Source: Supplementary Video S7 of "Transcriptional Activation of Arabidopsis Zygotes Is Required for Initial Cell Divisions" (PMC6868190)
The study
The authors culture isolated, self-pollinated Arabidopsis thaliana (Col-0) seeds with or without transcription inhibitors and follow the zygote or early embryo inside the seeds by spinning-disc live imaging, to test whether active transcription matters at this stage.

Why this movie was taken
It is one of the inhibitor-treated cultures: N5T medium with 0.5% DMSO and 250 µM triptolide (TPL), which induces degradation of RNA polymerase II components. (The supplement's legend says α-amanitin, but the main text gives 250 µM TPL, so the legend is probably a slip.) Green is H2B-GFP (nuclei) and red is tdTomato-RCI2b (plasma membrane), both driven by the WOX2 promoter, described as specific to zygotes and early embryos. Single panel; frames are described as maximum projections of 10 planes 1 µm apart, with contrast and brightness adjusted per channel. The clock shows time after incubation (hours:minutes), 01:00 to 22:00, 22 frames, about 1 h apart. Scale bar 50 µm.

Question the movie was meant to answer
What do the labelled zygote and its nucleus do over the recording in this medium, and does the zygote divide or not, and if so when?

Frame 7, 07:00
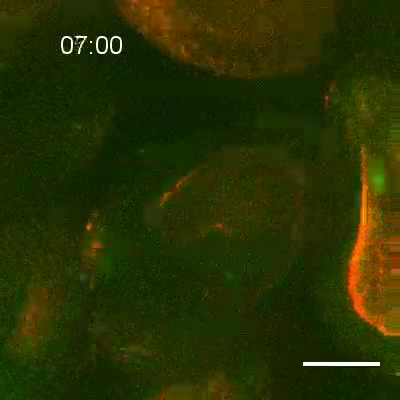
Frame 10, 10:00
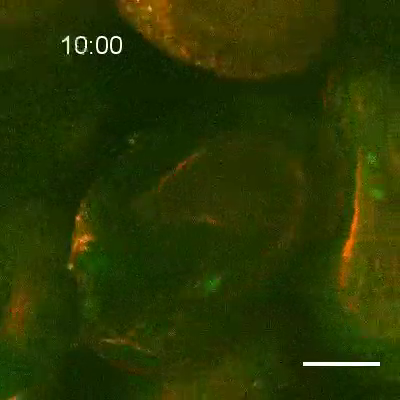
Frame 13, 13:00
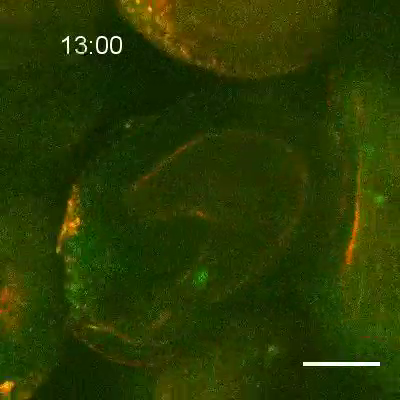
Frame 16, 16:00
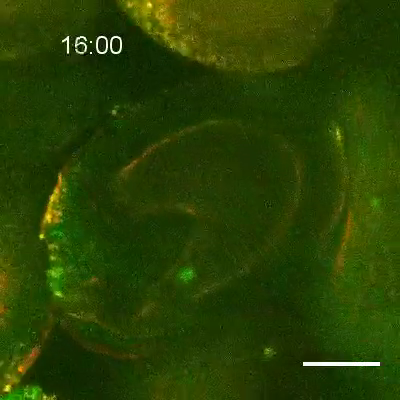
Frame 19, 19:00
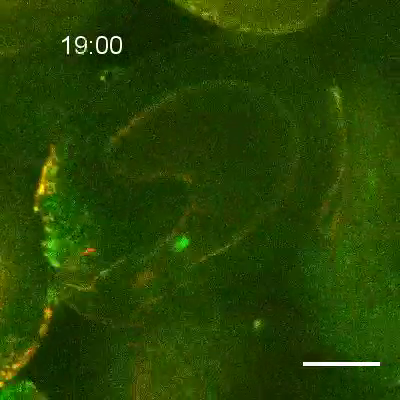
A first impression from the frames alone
Two seeds in the same drug bath differ: one zygote divides, the other keeps one nucleus. Frames: the edge pair appears at 09:00, while the central H2B-GFP nucleus stays single from 06:00 to 22:00 without a plate, sister nucleus or crosswall. Inference: the need for new transcripts may end at a commitment point that the edge zygote had passed before depletion and the central one had not. Uneven drug penetration through the integuments, or a damaged or unusually young central seed, could give the same split.

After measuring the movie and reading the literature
One drug-treated zygote divides, its neighbour stays single
Two Arabidopsis seeds in the same triptolide bath differ: a zygote cut off by the picture edge appears to divide once at about 9 hours, while the central one shows a single nucleus to the end, a mix of responses the paper already counts across 63 embryos.

In one triptolide movie, 1 of 2 scorable zygotes appears to divide and 1 of 2 stays single. The difference is seen; its cause is untested, because seed age, polymerase level and drug uptake are not recorded and washout was not done.

In the seed cut by the right edge, one nucleus is visible in all eight frames to 08:00, then two. They lie along the narrow micropylar end, move apart from 15 to 32 µm, and beat every other local maximum in that seed in 7 of 7 frames. Frame 9 is partly stale through compression, so the split falls between 08:00 and 10:00. The basal spot then fades. No crosswall or mitotic figure is visible and the spacing ends wider than in S8, so 'division' is the likely reading rather than a proven one.

The central seed shows one nucleus in 17 of 17 frames from 06:00. A search for a sister within 11-36 µm finds nothing above 0.31 of its strength in 15 of 15 frames from 08:00, while the same search finds the sister in S8 and S10 at 0.47-0.97. A sister outside the 10 µm stack cannot be excluded. The nucleus is not seen before 06:00; my focus measure was mixed, so youth and focus remain unseparated.

The paper already contains the biological result. Fig 3e is this movie, labelled arrested, and Fig 3f is a dividing embryo in the same medium. At 250 µM, 20 of 63 embryos arrested, 33 were delayed and 10 normal; in DMSO 0 of 60 arrested. The edge zygote would fit 'delayed (est.)', 25 of 63, under the authors' rule. If seeds are independent, 43% of random pairs would contain one arrested and one non-arrested embryo. The contrast is expected from published counts.

The commitment-point idea is therefore neither supported nor refuted. Seeds were self-pollinated and not age-matched. Against its simplest form, 2 of 2 zygotes with a nucleus visible at 01:00 in S6 and S9 did not divide, though under a higher dose and another drug. Limited drug access, raised by the authors, fits equally well. Brightening of the central nucleus is not general: the S6 nucleus dims late, the S9 nucleus rises to a plateau.

The nearest paper opened is the source itself. My searches found no timed test of this idea in open papers, by title and abstract only. What is left as new is one undescribed division at the edge of a movie shown as an arrest example. Adding the drug at known ages after hand pollination would decide the larger question.

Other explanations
Sources of variation within the best account (not separable here):
A) Commitment point already passed by the edge zygote: about 12% that this explains the pair. For: edge nucleus visible at 01:00, divides at 8-10 h; central nucleus not seen until 06:00, as in a younger zygote. Against: S6 and S9 nuclei are also visible at 01:00 and 2 of 2 do not divide, though under 500 µM TPL and AMA. Focus test mixed: green edge sharpness in the central seed rises from about 0.33 to 0.76-0.89, red falls from about 2.3 to 1.1-1.4, so late onset can be neither assigned to focus nor to age.
B) Unequal drug penetration: about 30%. For: the authors raise limited access; the effect is dose-graded. Against: never measured in either seed.
The rest of the 80% is unspecified variation.
Alternatives to the best account:
C) Central zygote damaged or dying, about 8%. Against: nucleus keeps its size and GFP rises about eightfold above background, whereas 'dead' means shrinkage or signal loss. Display adjustment and focus may inflate the rise.
D) Central embryo two-celled with its sister outside the stack, about 6%. For: the edge basal nucleus itself disappears from view. Against: no sister in 15 of 15 searchable frames by a search that finds it in S8 and S10.
E) Edge pair is not a zygotic division (overlapping or endosperm nuclei), about 6%. For: no wall or mitotic figure, and its separation (up to 32 µm) is wider than in S8 at the same delay. Against: 7 of 7 frames above all other maxima, axial and separating as in S8 and S10.

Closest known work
Nearest, opened: PMC6868190 (source). Same: drug, dose, this movie, and the mixture of arrested and dividing embryos (63 counted). Left as new: only that a second seed in this 'arrested' movie appears to divide once (n = 1).
PMC7070050 (opened, passages): Arabidopsis zygote and proembryo transcriptomes, inherited plus de novo transcripts; no inhibitor test in the passages returned.
PMC7317025 (opened, word search, no match for inhibitor or ZGA terms): review of early plant zygotes.
PMC12201997 (opened, word search, no match for inhibitor terms): rice zygotes lacking paternal BBMs arrest, from its abstract.
Ref 38 of the source (transcription required for zygote elongation and division, as the source describes it) was not found in the open collection and not read.

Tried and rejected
Compression as the source of the second edge spot: frames 7 and 9 are partly stale, but the pair persists in frames 10-15. Hidden sister in the central seed: not found in 15 of 15 searchable frames, with working controls; the orange patch is red as well as green. Early visibility as a predictor of division: 2 of 2 against (S6, S9). Brightening of the central nucleus as a sign of leftover transcription: not usable, since contrast was adjusted and GFP can mature late; re-tracked, the S6 nucleus holds at about 150-173 then falls to 119, and the S9 nucleus rises from 149 to about 190-197 and stays, perhaps near saturation, so brightening is not general in arrested zygotes. The S6 and S9 tracks of a check ran into the crop edge and are replaced by a check. Focus as the cause of late onset: mixed result, left open.

